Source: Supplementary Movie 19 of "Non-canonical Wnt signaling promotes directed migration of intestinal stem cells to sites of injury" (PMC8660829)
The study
The authors damage the fly midgut by feeding the bacterium Ecc15 or with a laser, then film dissected, living guts to see how ISCs behave and which signals from neighbouring cells matter.

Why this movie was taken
It tests Otk (the fly PTK7 orthologue, a cell-surface protein) in enteroendocrine cells, the secretory cells of the gut. Otk is knocked down by RNAi in those cells only, and the fly is infected with Ecc15, by the paper's standard method for 16 h before dissection. The grey-white signal should be miranda::GFP marking ISCs; the paper states this marker for the companion overexpression test, so it is likely but not certain here. Single panel, posterior midgut, 10 min between frames, clock in hours:minutes:seconds (0 to 2 h 30 min). Coloured dots and lines are tracks added by the authors, following the protrusion edge or, in cells without one, the most distal part of the cell cortex. No scale bar; field size not confirmed. No control is shown in this file.

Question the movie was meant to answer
How do the shape and position of ISCs behave over time in an infected gut when enteroendocrine cells lack normal Otk?

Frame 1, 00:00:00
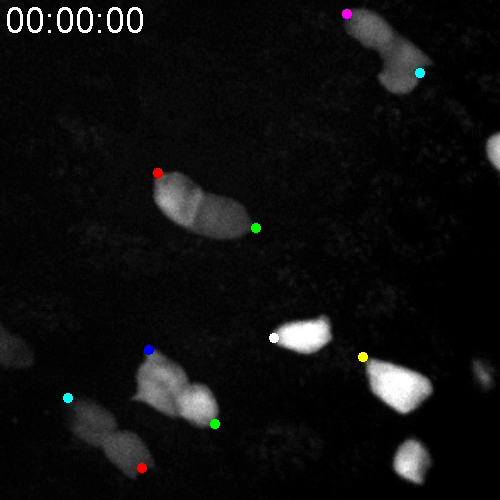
The adult fly midgut is a single-layered epithelium in which intestinal stem cells (ISCs) sit basally, near the basement membrane and visceral muscle, among large absorptive enterocytes and scattered enteroendocrine cells. ISCs normally divide to renew themselves and supply replacements. Ecc15 damages enterocytes, and the resulting stress signals push ISCs into faster division. Here the stem cells' partners are altered too: enteroendocrine cells have Otk knocked down, while the ISCs keep theirs. PTK7 proteins act in Wnt and planar polarity signalling and in cell movement in other tissues, so the test is whether enteroendocrine Otk helps ISCs extend protrusions and change position after damage.

The labelled cells, probably ISCs expressing miranda::GFP, lie as separate singles, pairs and a small cluster; enterocytes and enteroendocrine cells are unlabelled and fill the dark spaces between. The pairs, joined along broad contacts, are probably recent sisters, as expected in an infected gut, though no division is seen. Unequal GFP between cells may reflect different expression or a daughter retaining inherited GFP. Most cells are compact and smooth-edged. A few have tapered ends or short spurs, but none has a long protrusion. One frame cannot show whether these points are active or static.

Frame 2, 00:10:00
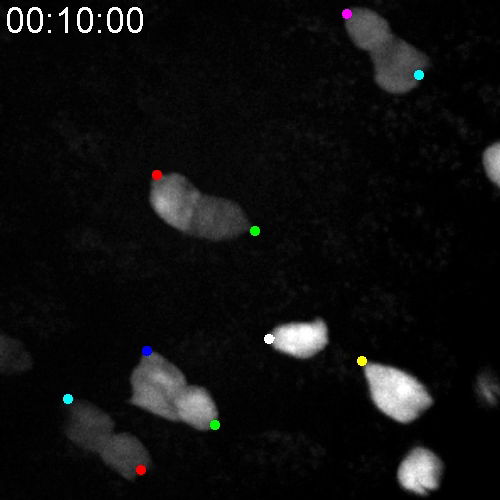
The ISCs mostly keep their shape and place over these 10 minutes. The pairs stay joined at the same contacts, and no cell sends out a protrusion or divides. The single ISC with a tapered end turns by about 10 degrees but lengthens little if at all, so the point looks more like a standing shape than a growing process.

The small edge changes mostly go toward smoother outlines: the spur on the three-cell cluster blunts, and an indentation in one of the far pairs fills out. Cortical relaxation could do this, as could a slight change in focal depth. The lowest bright cell looks about a third broader and gains a small notch, while its total GFP rises by about half. Spreading alone would not add GFP, so more of the cell probably came into focus, or it moved while the image was being taken.

Several cells on that side of the field shift the same way, by up to about a third of a cell width, without a leading edge forming. Gut movement or stretching, perhaps from visceral muscle, probably carries them, so this is not yet evidence of migration.

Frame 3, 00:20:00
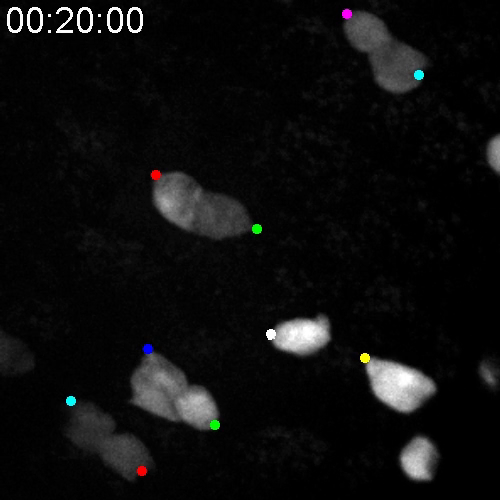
The gut wall probably springs back, returning the ISCs on one side of the field almost to where they began. The tapered cell, the lowest bright cell and the two partly visible cells at that margin all shift the same way, reversing their shift in the first 10 minutes, while the pairs and the three-cell cluster barely move. That graded, shared and reversible motion fits elastic tissue strain, perhaps from visceral muscle, better than independent crawling, though the unlabelled enterocytes cannot confirm it.

The tapered ISC tilts back by about 10 degrees and becomes slightly shallower, and its far end narrows, but its original point does not extend. Its body moves more than its tip, so this is reshaping without a growing protrusion. Its bright neighbour keeps a small corner knob, now slightly more distinct, which could be minor cortical activity. The lowest cell narrows, loses its notch and returns to its starting GFP total, so its earlier broadening was transient, from focus or motion rather than growth. The pairs keep their contacts, and no division is seen.

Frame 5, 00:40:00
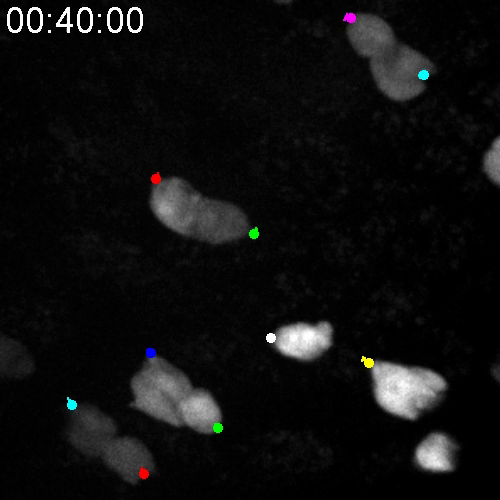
The tapered ISC is probably jolted by moving tissue, so that its blunt end appears lobed. Its outline stays smooth for the first 10 minutes, then within the next 10 that end broadens and splits around a cleft. The cell's area and total GFP both rise by about a fifth, which a simple change of shape would not produce, and the outline resembles two overlapping positions of the same cell. Movement during image capture explains this best; a second cell coming into focus, or actin-driven ruffling, is less likely but not excluded. Nothing shows rounding up for mitosis. Its tracked point shifts slightly back toward the body, so no protrusion grows there.

The lowest bright ISC holds still, then moves by roughly half its width over the same 10 minutes, to the same side as the lobed end, as does the faint marginal cell. Local gut deformation therefore seems likelier than crawling. The other marginal ISC does not follow, so the strain is uneven.

The far pair also looks slightly broader. The bright neighbour keeps its knob, now rounder, and the pairs and cluster drift slightly with their contacts intact.

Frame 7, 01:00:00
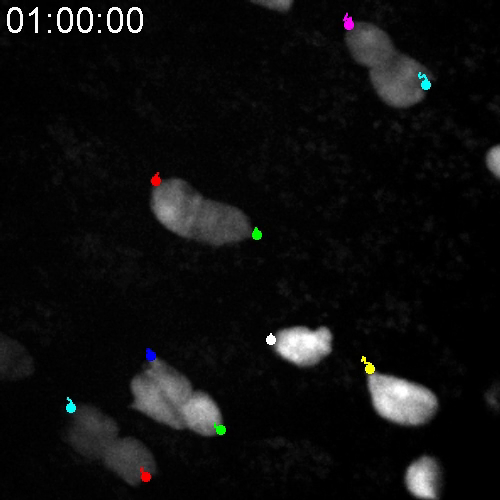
The tapered ISC recovers a smooth teardrop shape, so its lobed end was a brief appearance rather than the start of a protrusion or division. The cleft is almost gone after 10 minutes and the end is fully rounded after 20, while the tracked point keeps its shape and shifts back with the body. The cell's total GFP falls back to its earlier level along with the lobes. That fits tissue movement at 00:40 having shown the cell in two overlapping positions, or a second cell leaving focus, better than retraction of a ruffle, which would leave the total about the same.

The lowest bright ISC moves away from the tapered cell, by about two thirds of its width over the 20 minutes. The faint marginal cell shifts the same way, whereas the tapered ISC and the far pair move less and the middle pair hardly moves. This graded motion, partly reversing the lowest cell's earlier sideways shift, again suggests passive stretching of the gut rather than crawling.

The neighbour's knob persists without lengthening, and the pairs and cluster keep their contacts. At one hour, no sustained protrusion or division has appeared.

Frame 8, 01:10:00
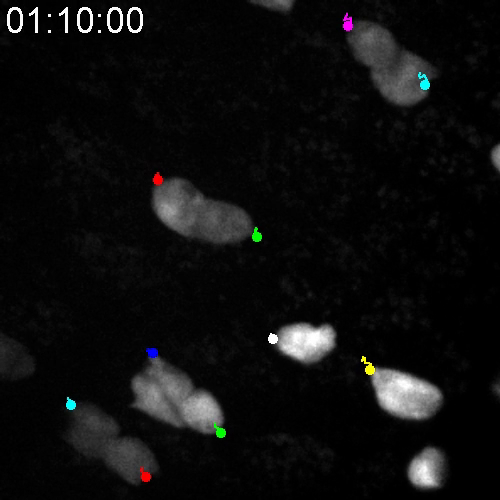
The gut wall probably recoils, carrying the ISCs partway back. The lowest bright ISC moves toward the tapered cell by about a quarter to a third of its width, partly reversing its earlier drift away. The tapered ISC shifts less in a similar direction, its knobbed neighbour less again, and the middle pair barely at all. This graded reversal strengthens the case for passive tissue strain, perhaps from visceral muscle, over crawling, in which each cell would be expected to move independently.

The tapered ISC stays smooth and hardly changes length; its point travels with the body rather than advancing. The neighbour's knob looks slightly broader and its notch deeper, but it does not extend outward, so this could be minor cortical remodelling or a small tilt. In the far pair, one cell keeps the faint corner beyond its tracked edge that it has had since the start. The corner looks a little broader but has not grown outward over 70 minutes, so it is a standing shape rather than a new protrusion. The pairs and cluster keep their contacts, and no cell divides.

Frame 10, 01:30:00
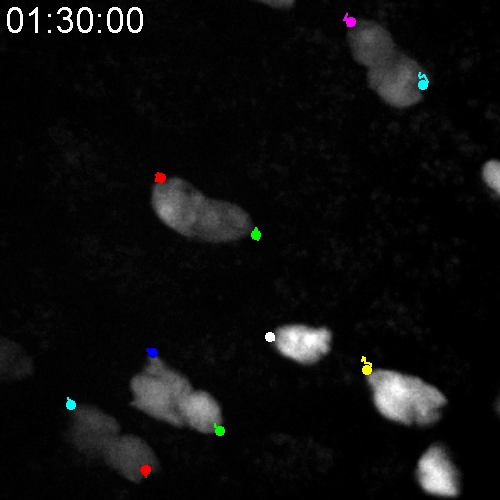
The tissue around the tapered ISC is probably jolted again, and the end opposite its point again looks lobed. The cell stays a smooth teardrop for the first 10 minutes, then within the next 10 that end becomes angular and splits around a cleft. The lowest bright ISC shifts toward the lobed side at the same time, by about a quarter of its width, and looks longer. Total GFP jumps by about 40% in that cell and rises slightly in the tapered one, while the pairs and cluster dim by about a tenth. Cells reshaping by themselves would not do this; movement during image capture, with a change of focal depth, would. Dissected midguts are often given a drug to quiet such muscle contractions (PMC9450890), so visceral muscle is a plausible driver, although some cortical ruffling remains possible.

The marginal ISC moves inward, in a different direction, so the strain is not a uniform shift. The boundary inside the three-cell cluster also blurs.

The tapered cell's tracked point moves outward only slightly, about as far as its whole knobbed neighbour shifts, so it is not clearly growing. The neighbour's knob flattens and the far pair's corner looks fainter, both in this dimmer, blurred view. The pairs stay joined and no cell divides.

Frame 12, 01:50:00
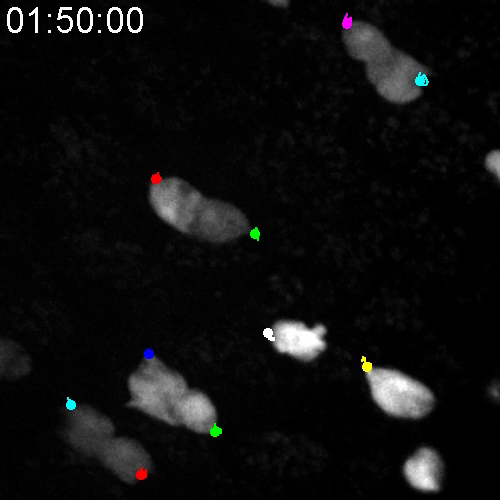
The knobbed ISC begins a slow whole-cell reshaping. Its knob re-forms, then stands out as a rounded bud behind a deepening notch, while the cell body turns by more than 10 degrees, occupies less area and brightens. Concentration of the same GFP into a smaller outline would fit active cortical contraction, but also tilting or thickening in depth as the tissue deforms. The bud's tip does not advance, suggesting pinching or bleb-like activity rather than a growing protrusion.

The tapered ISC is a smooth teardrop again within 10 minutes of its second lobing and stays smooth for the next 10. The lowest bright ISC becomes shorter and rounder over the same first interval and moves back by about a third of its width in total. This coupled reversal fits a relaxing gut wall. The tapered cell's tracked point stays almost fixed while its blunt end draws in.

The cluster's side spur sharpens slightly and the far pair's corner is clear again, both remaining short. The middle pair becomes slightly narrower with its contact intact. The bud suggests that the ISC cortex can still remodel with enteroendocrine Otk reduced, but no sustained extension or division appears.

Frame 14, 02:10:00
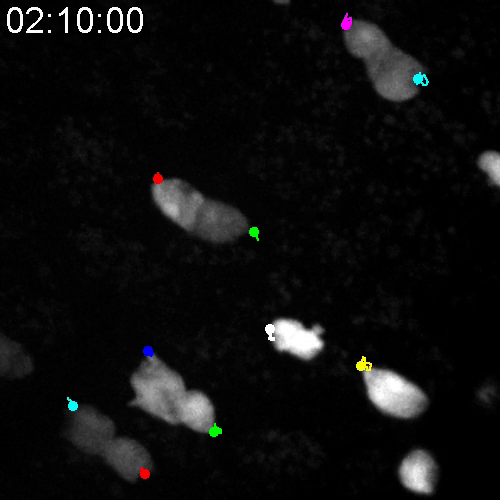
The gut wall probably contracts slightly, drawing the ISCs together rather than prompting them to crawl. The tapered ISC moves toward its knobbed neighbour through both 10-minute steps. Its blunt end moves at least as far as its tracked point, so the advancing track reports displacement of the whole cell, not protrusion growth. The lowest bright ISC and both marginal cells beside it move inward too, mostly in the first 10 minutes. On the opposite side of the field, the dimmest pair and the faint marginal cell move inward only very slightly, so the shortening is mainly local.

The knobbed ISC changes most. Its body turns by nearly another 20 degrees, brightens further and gains a shallow waist, so that it looks bilobed. Contraction, folding or tilting could do this; without a nuclear marker the waist cannot be read as division, and no rounding preceded it. Its bud first gains a narrower neck, then becomes smaller and dimmer, by retraction, pinching off or loss of focus.

The tapered ISC and the middle pair also become narrower and brighter, with the pair's total GFP nearly unchanged, as expected if cells squeezed in the plane of the gut wall grow thicker in depth. The far pair's corner shortens, the cluster's spur stays short, and the pairs remain joined.

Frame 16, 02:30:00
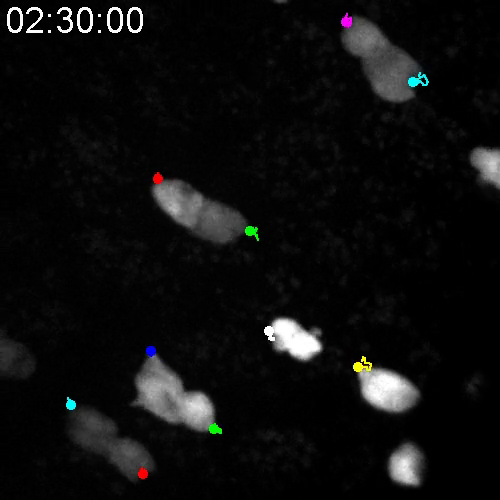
The gut wall probably goes on contracting, and the ISCs are drawn together again without crawling. The lowest bright ISC moves about a third of its width toward the field's middle, mostly in the first 10 minutes, while the tapered ISC mainly tilts. That cell then shifts toward its knobbed neighbour, its blunt end moving two to three times as far as its tracked point. It therefore shortens, and the advancing track again reports displacement rather than protrusion growth. Cells at both margins edge inward, as tissue shortening predicts; the brightest of them shows a lobed outline as more of it comes into view.

The knobbed ISC turns by about another 10 degrees and stays compact and very bright, with a dimmer flap along one side. Its bud persists for 10 minutes, then fades without extending; retraction, pinching off or focus loss remain possible. The cluster narrows, but its spur stays short.

Over 2.5 hours, these ISCs change outline, and several become smaller and brighter, but they show no sustained protrusion, independent migration or clear division. That fits a need for enteroendocrine Otk in ISC motility, but without a matched control this movie cannot establish it.

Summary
In the fly midgut, basal ISCs replace enterocytes damaged by Ecc15. This movie asks whether Otk in enteroendocrine cells helps ISCs move after damage. Over 2.5 h the labelled cells, probably ISCs, stay near their starting places. Pairs and the cluster keep their contacts, and no division is evident.

Two bright single cells change outline most. The tapered ISC looks lobed at 00:40 and 01:30, opposite its point, and is smooth again by 01:00 and 01:40; tissue movement during imaging probably explains both. Its neighbour's corner knob flattens at 01:30, becomes a bud by 01:50 and is a dim remnant at 02:30, while that cell's body turns by about 40 degrees.

Several cells shift together, outward by 01:00, partly back at 01:10, and inward from about 01:40. Passive gut deformation, perhaps muscle-driven, probably explains much of this, but muscle and enterocytes are unlabelled. During the inward phase several ISCs become smaller and brighter. The tapered cell ends shorter and rounder, so its advancing track mainly reports displacement.

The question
With enteroendocrine Otk knocked down, ISCs in this infected gut extend no sustained long protrusion. Between 00:00 and 02:30 the measured tracks move less than a fifth of the tapered cell's length in net terms, and most fold back on themselves. The knobbed cell's bud suggests the cortex is not frozen; the lobes are not safe evidence of cortical activity.

In the paper's infected gut without this knockdown (Supplementary Movie 2), ISCs spread broad protrusions and several tracked nuclei travel about 6 to 14 µm, up to about three nuclear diameters, in a similar time. The contrast fits a need for enteroendocrine Otk. It is only partial evidence: that movie uses other markers and tracks nuclei, each movie shows one gut, and here the knockdown is not shown and enteroendocrine cells are invisible.

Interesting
First, the tapered ISC looks lobed twice, about 50 minutes apart, as the lowest ISC shifts toward the same side. Total GFP jumps briefly in one or both cells, and the lobed outline resembles two overlapping positions of one cell, so a gut twitch during imaging is likelier than ruffling. Confidence is moderate, with only two events. Enteroendocrine DH31 cells regulate peristalsis in the larval midgut (PMC2933646), so altered motility is a further possibility. Image faster in 3D with muscle labelled, with and without a muscle relaxant.

Second, the knobbed ISC turns, loses over a quarter of its area between 01:20 and 02:30, and looks bilobed while its bud fades. Contraction, blebbing, tilt, cell injury or an obscured division are all possible. Confidence is low. Faster stacks with membrane, myosin, nuclear and cell-death markers would distinguish these.

Third, from 01:10 to 02:30 the tapered cell loses about 28% of its area and the middle pair about 18%, both brightening; the far pair changes least. The middle pair's total GFP is nearly constant, so it probably thickens in depth as the wall shortens; declining cell health or volume loss is an alternative. Confidence is moderate for the change and low for the cause. Measuring cell volume in 3D with a viability dye would test this.

